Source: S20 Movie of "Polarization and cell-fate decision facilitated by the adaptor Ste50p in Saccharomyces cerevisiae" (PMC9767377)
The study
The authors treat Saccharomyces cerevisiae with the mating pheromone α-factor and follow single cells by time-lapse microscopy, asking where Ste50p is, how much of it there is, and how this relates to what each cell does. Possible responses include forming a mating projection (shmoo), arresting without one, or continuing to divide.

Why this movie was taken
It is one of a set of examples of the different responses seen in one treated population; this one concerns a mother/daughter pair. The cells are described as ste50Δ bar1Δ yeast carrying GFP-tagged STE50 under its natural promoter on a low-copy plasmid, exposed to 2 µM α-factor. Left panel: Ste50-GFP fluorescence (green, brighter where there is more Ste50p). Right panel: the same field in DIC, showing cell shape. The paper gives 10 min intervals over 8-12 h for its time-lapse imaging; no clock or scale bar is visible in the two frames supplied.

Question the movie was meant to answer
How does each cell of the pair respond in shape and division during pheromone exposure, and does its Ste50-GFP signal change in level or position over time?

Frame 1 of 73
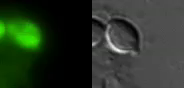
A haploid yeast cell is deciding whether to keep dividing or prepare to mate. From other work, α-factor binds the receptor Ste2p and frees Gβγ, which recruits the Ste5p scaffold and activates the kinase cascade Ste20p, Ste11p, Ste7p, then Fus3p/Kss1p. Far1p then holds the cell in G1 and helps steer Cdc42p and actin to one site, where wall growth builds a shmoo. Ste50p binds Ste11p and helps bring it to its membrane-bound activator, so Ste50p supply could tune the response. Here Ste50-GFP is the only Ste50p, and its plasmid copy number may differ between cells. Without the Bar1p protease, the cells cannot degrade pheromone by that route, so exposure should be sustained.

The main cell is already polarised: its body tapers to a point with a small nub, away from the neighbour it touches. This could be an early projection or an emerging bud; one frame cannot separate them, nor show which cells form the mother/daughter pair. Ste50-GFP fills much of the cytoplasm, stronger in the half toward the tapered end and weaker toward the neighbour, where a vacuole probably excludes it. No distinct spot or rim marks the tip, so Ste50p is not visibly concentrated there. The cut-off neighbour also expresses it.

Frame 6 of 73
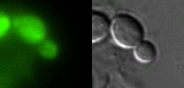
The main cell is dividing rather than building a mating projection: the nub was an emerging bud, which settles the earlier ambiguity. It swells steadily into a round daughter more than half the mother's width, joined by a narrow neck, whereas a shmoo would stay broadly continuous with the cell body. The mother changes little in size, as expected when Cdc42p and actin send secretion into the bud. This cell had probably passed Start before Far1p could block its G1 CDKs. From other work, such cells finish the cycle under way, and CDK activity dampens pheromone signalling partly through Ste5p, so budding here need not mean pheromone resistance.

Ste50-GFP appears in the bud as it grows and fills it diffusely, probably carried in with cytoplasm through the neck. The bud brightens but stays dimmer than the mother; its smaller thickness could explain some of this. No spot or ring marks the bud tip or neck. Separation is not yet visible.

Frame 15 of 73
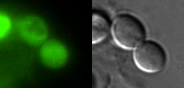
The daughter has grown to nearly the mother's size, and Ste50p has shifted in relative level between the two. The daughter expands fastest until about frame 9, then more slowly, staying round, as expected when growth turns from the bud tip to the whole bud surface late in the cycle. A narrow dimmer gap in Ste50-GFP marks the neck, but it changes little once the bud is large, so it may simply be the thin neck; whether cytokinesis has happened is not yet clear. Neither cell has visibly rebudded or projected. Most of these 90 min still belong to the first division, so they do not yet test for G1 arrest.

Ste50-GFP rises in the daughter early, overtakes the mother's by about frame 10, and then roughly holds as the daughter enlarges, which suggests continued supply or synthesis. The mother fades by about a quarter. Bleaching alone is unlikely, since the daughter brightens under the same illumination; the neighbour is saturated and cannot serve as a control. Sharing protein with the bud, turnover and uneven plasmid inheritance could all contribute. A shifting dark, round compartment, probably the vacuole, excludes Ste50p in the daughter; a larger one appears in the mother. No tip or cortical enrichment is visible.

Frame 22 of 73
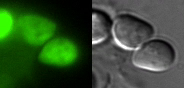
Mother and daughter complete their division and both switch from rounded to polarised growth, making mating projections, which supports G1 arrest after division rather than a slow cycle. At frame 16 Ste50-GFP spans the neck as brightly as the mother's cytoplasm; by frame 18 a deep gap parts the cells, so cytokinesis probably finished between them. That one-frame bridge could be cytoplasm in a still-open neck, brief recruitment to the division site, or a focus change. Both stay rounded through frame 17; by frame 19 each has a blunt extension, which then lengthens. The broad bases merge with the cell bodies without a bud-like neck, so these look like young shmoos. The near-synchrony fits a shared release from division, probably letting Gβγ–Far1p recruit Cdc42p activation and actin-guided secretion. Both projections arise near the old division site, on opposite flanks. In other work, saturating uniform pheromone makes cells shmoo at the presumptive bud site by default [PMC3718343].

Ste50-GFP rises in both cells by roughly 15% and reverses the mother's fade, with the daughter still brighter. New synthesis may contribute, but a focus change is possible. Ste50p fills the projections diffusely, with no persistent tip enrichment.

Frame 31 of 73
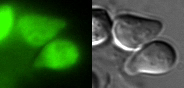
Mother and daughter now keep their growth on one axis each and do not rebud, so the young shmoos have become clear mating projections. The mother's tip advances fairly steadily and turns her into a tapered wedge. The daughter's projection narrows and gains a concave lower flank, with most of its advance by about frame 28. The rounded cell bodies change little, so new wall is probably going mainly to the tips, where stable Cdc42p activity and actin cables would direct secretory vesicles. About 90 min without a new bud supports continued Far1p-dependent G1 arrest. The tips keep pointing in roughly opposite directions, as expected without a local pheromone source.

Ste50-GFP climbs modestly in both cells to about frame 29, then the daughter's eases back, leaving her still brighter; continued synthesis during the pheromone response is one explanation. It enters both projections but looks dimmer there, especially in the daughter, probably because they are thinner or out of focus. For about 40 min (frames 23–27) the mother holds a brighter patch in her cytoplasm on the daughter-facing side, well behind the tip. It lies beside darker regions, so it is probably cytoplasm displaced by vacuoles rather than a polarity site. Signalling need not concentrate most Ste50p at the tip; a small cortical pool could go undetected.

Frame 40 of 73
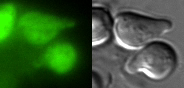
Mother and daughter now diverge in how they use new growth, although neither rebuds. The mother keeps extending at one site. From about frame 35 her tip advances somewhat faster, and by frame 37 it narrows into a short finger with a concave lower flank, probably because Cdc42p and exocytosis are confined to a smaller patch of cortex. The daughter's tip barely advances, while her body bulges beside the projection and deepens the notch at its base. The bulge is broad and has no neck, so it is not a recognisable bud. Her polarity patch has probably weakened or moved, spreading wall growth over the body. It could precede a second projection, which many *bar1Δ* cells make within 6 h at high pheromone [PMC2586657], but cell tilting might contribute.

Ste50-GFP remains higher in the daughter, now mostly within her rounded body, with her projection fainter; projection thickness, focus or a vacuole could explain this. In several frames from 35 to 39 the very end of that stalled projection is slightly brighter than its shaft. This could be a small Ste50p pool left at the tip or just its wider end, and it is far weaker than the tip spot seen in a companion movie of another shmooing cell. The mother's signal dims slightly but reaches into her finger, without clear tip enrichment.

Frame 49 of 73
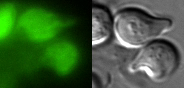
The mother now follows the daughter: her projection stops advancing while her body rounds out, so their divergence may be partly one of timing. Her finger tip stays in place from about frame 42 as the shoulder behind it swells and its upper flank turns concave. Her polarity patch has probably weakened or moved, sending wall growth to the body, though rolling could add to the change. The daughter's lower body pushes out into a blunt lobe, deepening the notch. With its broad base and no neck, this favours an early second projection over a bud. Neither cell rebuds, consistent with continued arrest.

Ste50-GFP falls by about a fifth in the daughter, while the mother's body brightens only slightly, so the mother overtakes her at about frame 45. The differing trends argue against bleaching alone; turnover, thickening of the mother's body or focus could contribute. The daughter's first projection nearly loses its Ste50-GFP around frames 47–48, just as it comes to look thinner. Its wall stays in place, so it has probably tilted out of focus or its cytoplasm has withdrawn after growth stopped. A brighter patch on the mother's daughter-facing side around frames 44–48 is not at her tip and probably reflects cytoplasm displaced by organelles. Neither tip is clearly enriched by frame 49.

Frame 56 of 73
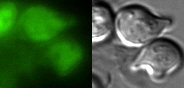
The daughter's blunt lobe is resolving into a narrower, rounded knob, which strengthens the case for a second mating projection. From about frame 51 its outer flank straightens and then turns slightly concave, while the body beside it widens away from the first projection. The tip itself advances little, so this may be polarised growth refocusing on a smaller Cdc42p patch, or flank expansion and tilting making the lobe stand out. Ste50-GFP tapers into it without a clear neck, so a bud is less likely but not excluded. The first projection remains stalled and now shows no Ste50-GFP above the surroundings.

The mother's finger also stays stalled, and her body swells only slightly. Neither cell clearly rebuds, as expected under sustained arrest, and shifting granules show that their cytoplasm remains mobile.

Ste50-GFP declines by a similar fraction, roughly an eighth, in both cells, leaving the mother brighter. The neighbour dims too, so a shared cause such as bleaching or focus is plausible alongside turnover and dilution. A darker region near the daughter's old projection is probably a vacuole; neither projection tip is enriched.

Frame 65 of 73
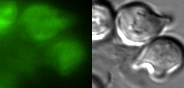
Mother and daughter have both nearly stopped growing and remain undivided. Over about 90 min at the stated interval, both cell outlines barely change. The daughter's knob neither lengthens nor swells. The daughter herself, as the mother's bud, took only about 50 min to exceed half the mother's width, so this stasis makes an actively growing bud unlikely. It also means the second projection, if that is what the knob is, has stalled early, so its refocused polarity was probably weak or short-lived. Declining nutrients, light stress or fading pheromone signalling could each slow wall growth. Granules keep rearranging, most obviously in the mother, so the cytoplasm is still mobile and neither cell has visibly lysed.

Ste50-GFP dims slightly in both cells, with the mother still a little brighter. With so little growth, dilution now explains less of this, leaving turnover, reduced synthesis or bleaching. The mother's slightly brighter daughter-facing edge recurs, probably as cytoplasm beside organelles. Ste50p still shows no enrichment at either projection tip or the knob.

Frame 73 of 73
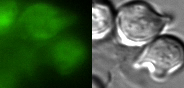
Mother and daughter end the movie in a stable non-dividing state, with wall growth essentially stopped. Neither outline visibly changes over about 80 min at the stated interval: the mother's finger, the daughter's first projection and her knob all keep their lengths, so polarity does not visibly restart. Neither cell has rebudded since they parted around frames 16–18, about nine hours earlier, which fits lasting pheromone arrest, although starvation or light stress could now help hold it. Granules still rearrange in both cells and Ste50-GFP is retained in their bodies, so membranes are probably intact, though neither observation proves the cells could divide again.

Ste50-GFP dims a little further, by a similar fraction in both cells, leaving the mother slightly brighter. Without growth, dilution cannot explain this; the neighbour dims too, so bleaching or focus could act alongside turnover. A faint brighter patch near the base of the mother's projection recurs from frame 68 to about 72 and is weaker at the end; it sits behind the finger rather than at its tip. Across the movie, Ste50p levels shift between the pair, yet both cells form projections without a strong, stable tip enrichment.

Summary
In yeast, α-factor signalling through the Ste11p kinase cascade, which Ste50p supports, normally produces Far1p-dependent G1 arrest and Cdc42p-guided growth. At the stated 10 min interval, the main cell first completed a division already under way. Its nub swelled into a daughter over the first 2 h, and the two cells probably parted between 2.5 h and just under 3 h (frames 16–18). Neither budded recognisably again. Both began mating projections at about 3 h (frame 19), near the old division site. The mother's projection narrowed into a finger by 6 h (frame 37), then stalled by about 7 h as her body rounded. The daughter's stalled earlier, and her body bulged into a lobe that became a knob by about 9 h (frame 56), probably a failed second projection. Both outlines were nearly static for the last 2.5 h. Ste50-GFP stayed mostly diffuse and outside probable vacuoles. Its level changed separately in the two cells before both dimmed together.

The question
The movie answers this partly. The shape and division responses are clear: one division (frames 1–18), then projections in both cells (19–40) and no recognisable rebudding through frame 73. G1 arrest itself is inferred. The daughter's knob is less certain, because a stalled bud is not excluded. Ste50-GFP changes in level: the mother fades while the daughter rises and overtakes her by about frame 10, both rise to about frame 29, and the daughter's later fall puts the mother slightly ahead from about frame 45. Both then dim by similar fractions, when bleaching and focus could contribute. In position, Ste50p enters the bud and projections. It bridges the neck in a single frame (16), and fades from the daughter's first projection around frames 47–48, by withdrawal or by tilting out of focus. No strong, stable tip or neck enrichment is visible, although a companion movie shows a clear tip spot in another shmooing cell. A small cortical pool could be missed, and one pair cannot show that Ste50p level determines response.

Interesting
1. The daughter's first projection stalls before a lobe forms elsewhere (frames 31–56). Her polarity site may have dissolved and reformed under sustained pheromone; second projections within 6 h are known in *bar1Δ* cells at high dose [PMC2586657]. I am moderately sure that growth relocated, less sure that the knob is a projection. Bem1p or Spa2p would track polarity, septins would help separate bud from shmoo, and nuclear Whi5p would report G1.

2. Mother and daughter project almost together, within about 30 min of parting, both near their old division site but on opposite flanks (frames 16–22). Shared cell-cycle timing and bud-site cues could explain this. The pattern is clear, but the cause is a guess from one pair. Many pairs, with and without *RSR1*, would test it.

3. The pair's Ste50p ranking reverses twice (frames 10 and 45) without a matching switch in fate. Signalling may tolerate this range, or total GFP may not reflect active Ste50p. The early reversal is the more certain, since thickness and focus may affect the later one. A genomic *STE50-GFP*, a second constitutive fluorophore, z-stacks and a Fus3p activity reporter would separate these.

